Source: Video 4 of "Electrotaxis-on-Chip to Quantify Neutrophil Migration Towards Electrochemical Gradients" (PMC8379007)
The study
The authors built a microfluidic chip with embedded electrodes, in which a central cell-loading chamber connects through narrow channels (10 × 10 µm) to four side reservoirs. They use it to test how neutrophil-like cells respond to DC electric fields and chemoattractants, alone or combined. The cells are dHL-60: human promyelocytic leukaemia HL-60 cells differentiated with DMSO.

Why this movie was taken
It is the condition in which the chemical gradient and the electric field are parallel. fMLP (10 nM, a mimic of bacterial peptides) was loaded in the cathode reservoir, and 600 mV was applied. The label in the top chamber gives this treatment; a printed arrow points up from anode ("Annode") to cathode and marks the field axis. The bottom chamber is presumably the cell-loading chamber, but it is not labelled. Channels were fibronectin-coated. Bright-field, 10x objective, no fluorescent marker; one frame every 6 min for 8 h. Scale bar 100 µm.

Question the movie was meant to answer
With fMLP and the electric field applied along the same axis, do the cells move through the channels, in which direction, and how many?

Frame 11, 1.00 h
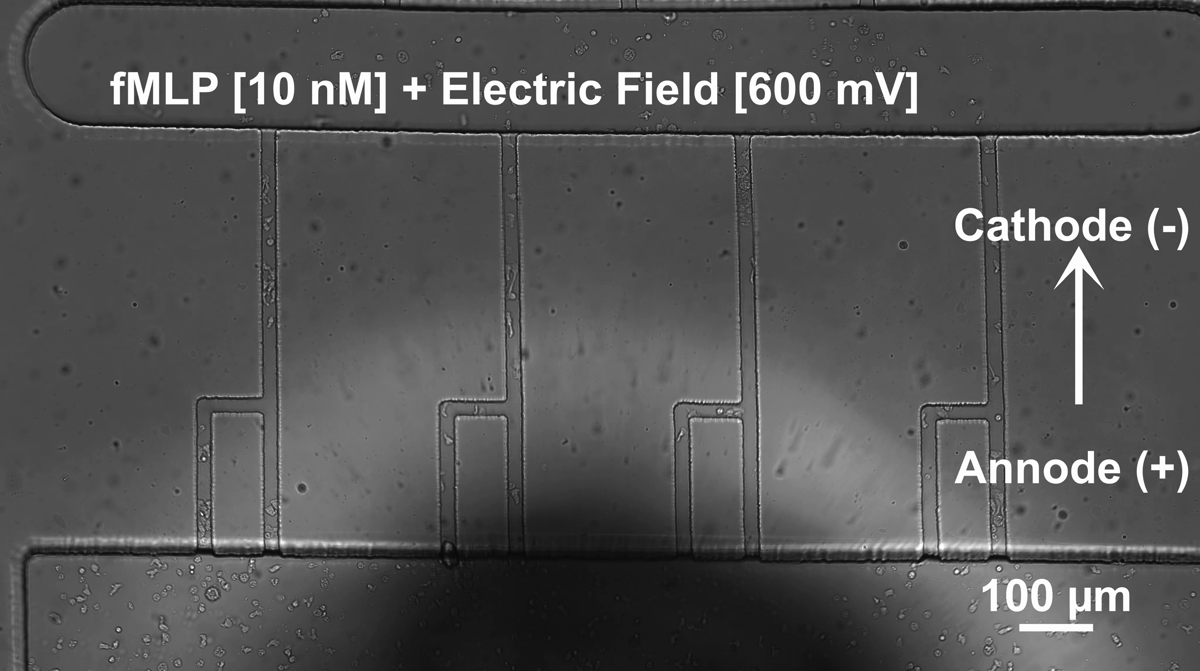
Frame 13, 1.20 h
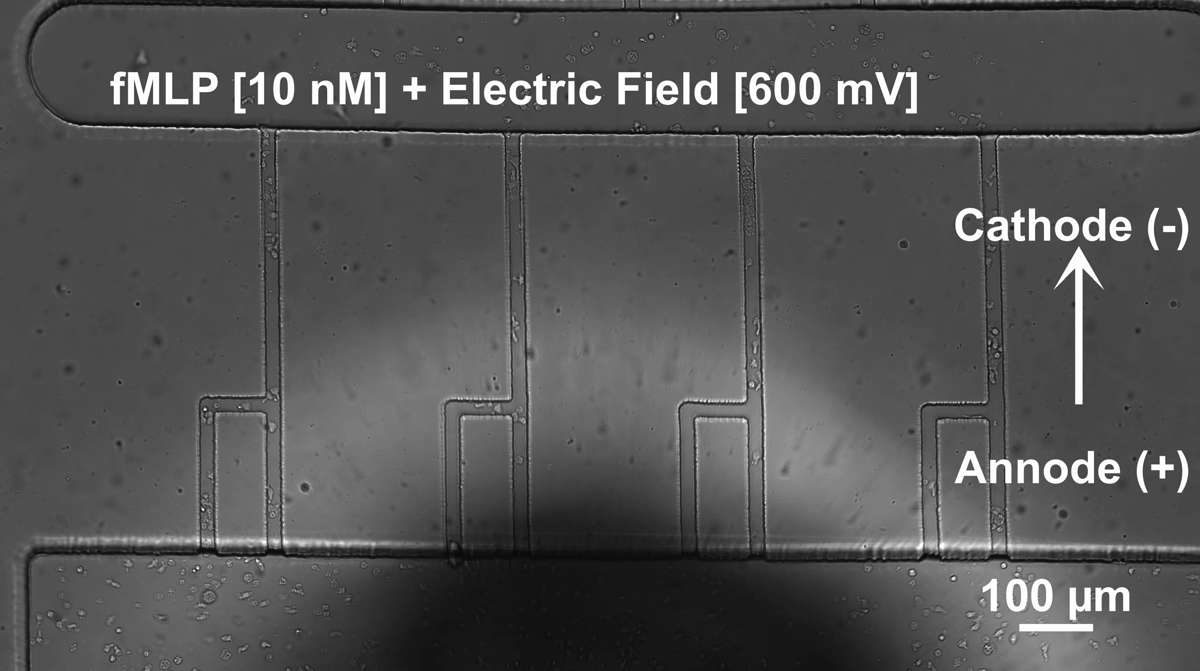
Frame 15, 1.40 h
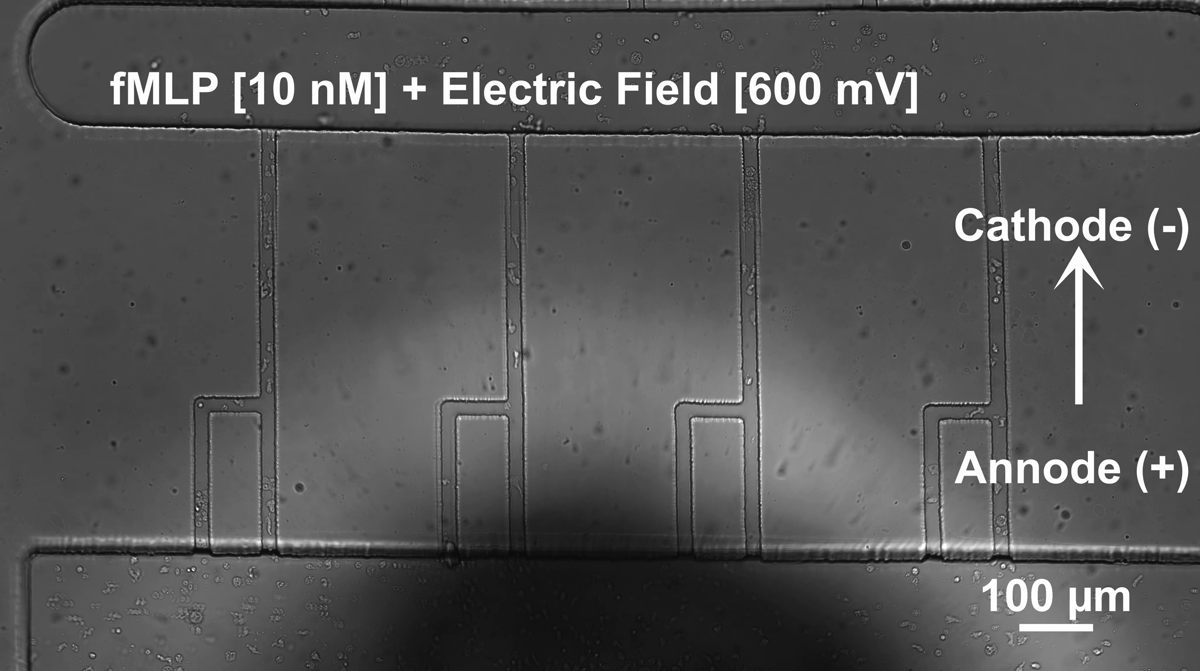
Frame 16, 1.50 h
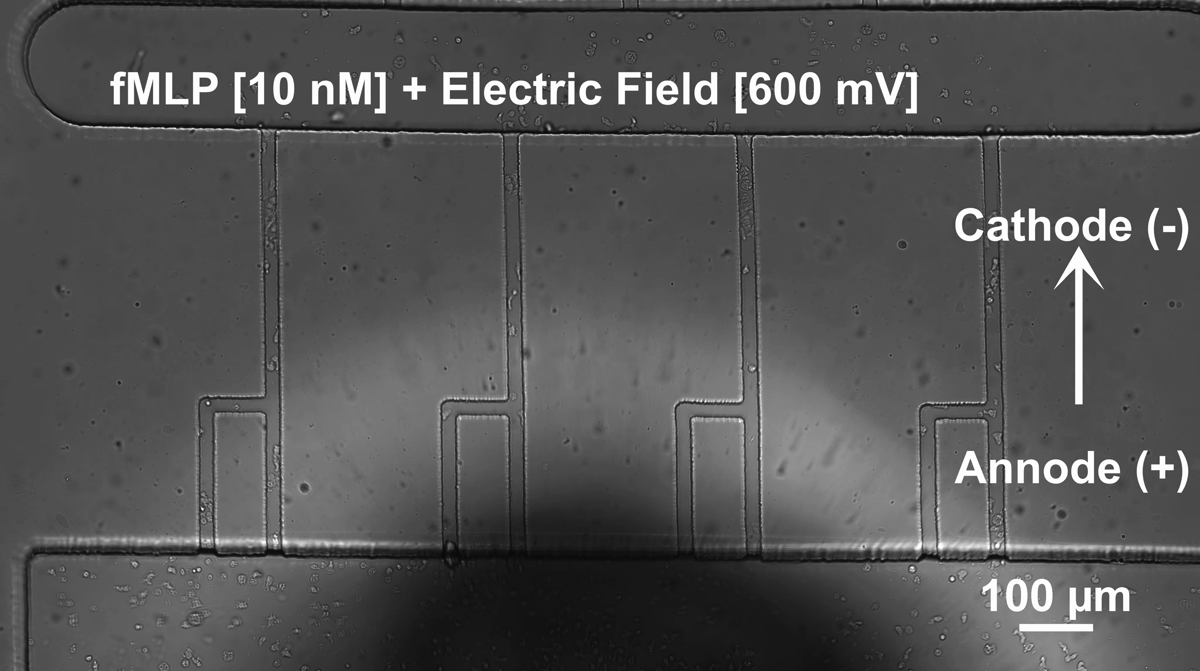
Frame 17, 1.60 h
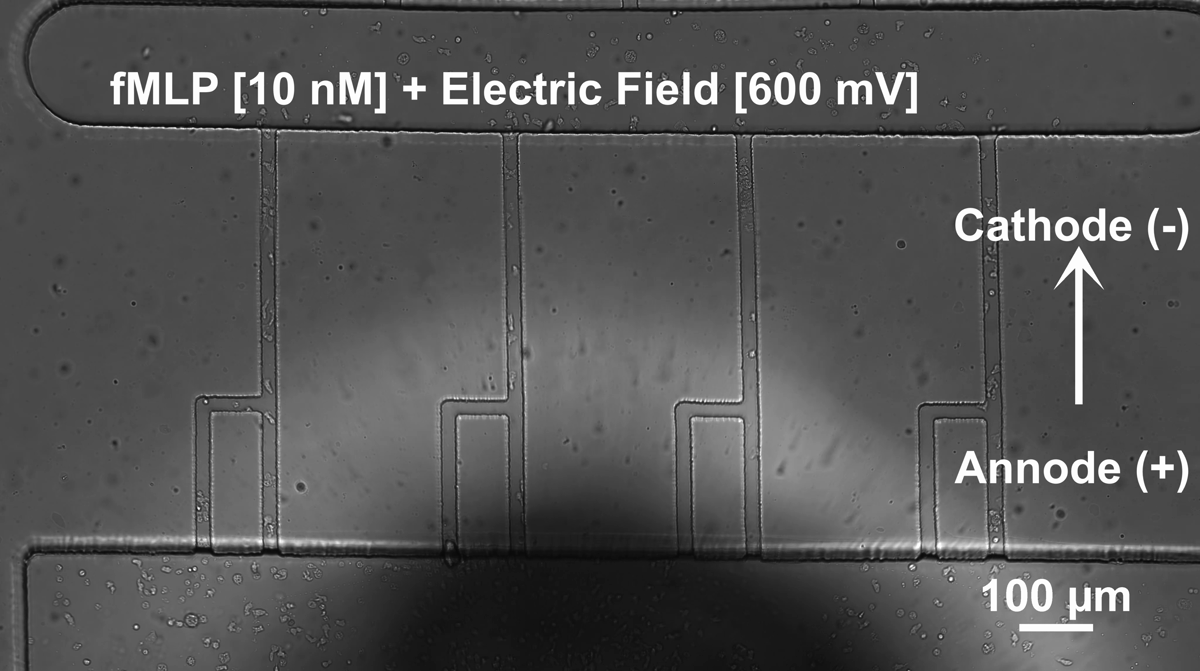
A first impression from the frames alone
The forked channel may be a built-in dose test, with no obvious speed step at the junction. Established physics: in a passive fork of equal cross-section, current and steady diffusive flux from the two entrances add in the shared channel. From the visible path lengths, the straight entrance should carry about 60% and the longer detour about 40% of the shared-channel field and linear gradient. Seen: speed estimates in entrances, cross-arms and shared channels all fall in a similar range of about 5-15 µm/min, if identities hold. Inference: cue strength may set bias or recruitment rather than crawling speed. Such a comparison could give dose information from this single movie.

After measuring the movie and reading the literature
Cell speed is similar across channel forks
In one movie of four forked microchannels, neutrophil-like cells as a population move at about the same speed before and after the fork, although the electric and chemical guidance should be about 1.7 to 2.4 times stronger after it; cell-by-cell proof, the guidance itself and the cause are all untested.

Three tests that the idea needs could not be made: following the same cell across a junction, measuring the field or fMLP, and a fork without a cue split. What follows concerns four forks in one movie, as a population.

Each channel begins as two entrances, one straight and one with a detour, which merge. If current and diffusion are passive, the shared part carries the sum. Measured lengths put the straight limb at 0.58-0.59 and the detour at 0.41-0.42 of the shared cue, so the reader's 60/40 is sound as geometry. The paper's simulated potential shows the same tendency.

The reader's speeds rest on following cells, and that fails: moving cells travel in six minutes about as far as their spacing, and only 6 of 1522 automatic links crossed clearly into the shared channel. I measured instead how the pattern of moving cells shifts between frames. In the first 2.3 h forward speed was 10.9 µm/min in the straight limb, 11.6 in the detour and 11.9 in the shared channel; shared/straight 1.09 [0.94-1.28], shared/detour 1.03 [0.85-1.27]. Simulated cells gave 1.04 and 1.04 for equal speed, 1.52 and 1.83 for speed following the cue. A large step is therefore unlikely; one of about a quarter is not excluded. The field-only movie looks similar and the LTB4 movie is undecided.

Other measurements disagree or complicate this. By eye, the first wave seems faster above the junction in two forks. Over the full movie the shared channel holds only 0.60-0.70 of the cells in both limbs together, in 4 of 4 forks; equal forward speed predicts about 1, or about 0.9 with overlap. In the early window of the speed test this deficit is not clear. Lingering, clumping and corner pauses, which are visible, could cause it as well as weaker bias. Backward motion does not decide: it is weak in the straight limb, absent in the detour and no lower in the shared channel over the full movie.

Bias rather than speed is thus permitted, not shown, and cannot be general: Figure 6 has speed nearly doubling when the field is added to fMLP. The nearest paper opened, from the same group, already used weaker-gradient side rungs as a directionality test; separate control of speed and direction is reported in Dictyostelium. New here is only the speed comparison across a fork with a field. PMC3001269 was not opened. Faster imaging and a tracer would decide.

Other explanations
1. Saturated cue: speed is already maximal in both limbs. Fits equal speed; no dose series within the movie to test it. About 0.4 as cause of equal speed; compatible with the best explanation.
2. Geometry, crowding and residence: slow or rounded cells, clumps and corner pauses raise entrance occupancy with no dose effect. Clumps in the fork 0 leg and round cells gathering at junctions are seen. About 0.5 for the occupancy result.
3. Speed proportional to cue. For: occupancy 0.60-0.70 lies nearer to its 0.47 than to 1.00, and by-eye fronts in forks 0 and 3. Against: correlation ratios 1.09 and 1.03 against 1.52 and 1.83. About 0.12; a small step about 0.3.
4. Cue not split as modelled: unequal depth, convection, or voltage lost at stainless-steel electrodes at 600 mV (inference; untested). About 0.3; would void the dose test but not the speed result.
5. Wrong identities at 6-min intervals. True of the reader's estimates; the correlation method does not use identities.

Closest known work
PMC6422936 (opened, passages) is the nearest: same laboratory, dHL-60, 10 nM fMLP, with ladder rungs whose gradient is 10-fold weaker than the straight channels, used as a built-in directionality test; velocity (10.5 µm/min toward fMLP) is reported separately from 'lost' and oscillating cells. Left as new here: a fork with an electric field, and forward speed compared between limbs of different modelled cue strength.
PMC6679393 (opened, passages): Dictyostelium electrotaxis; directedness and speed separately regulated; field reversal flips direction with little change in speed. Differs: organism, open surface, no fork.
PMC5789854 (opened, passages): human neutrophils in mazes; attractant identity changes speed and exploration; no dose step.
PMC3001269 (directional decisions in bifurcating channels, 2010): not opened, known only from reference lists; it may hold the nearest chemotaxis test.
PMC5621068 (electrotaxis microfluidics review): search listing only, not opened.

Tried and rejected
Pair-displacement histograms: too noisy. Global-assignment tracking: few clear links, and junction-crossing links favour long jumps, so its 10-12 µm/min crossing values were not used. By-eye first-wave fronts suggested acceleration above the junction in forks 0 and 3, but cells merge and overtake; kept as evidence against. Occupancy alone seemed to support speed proportional to cue but cannot separate slow, turning and paused cells. A simulation with strong entrance reversals gave occupancy 0.38-0.40 and backward signals of about 0.7, stronger than observed, so it does not fit either.

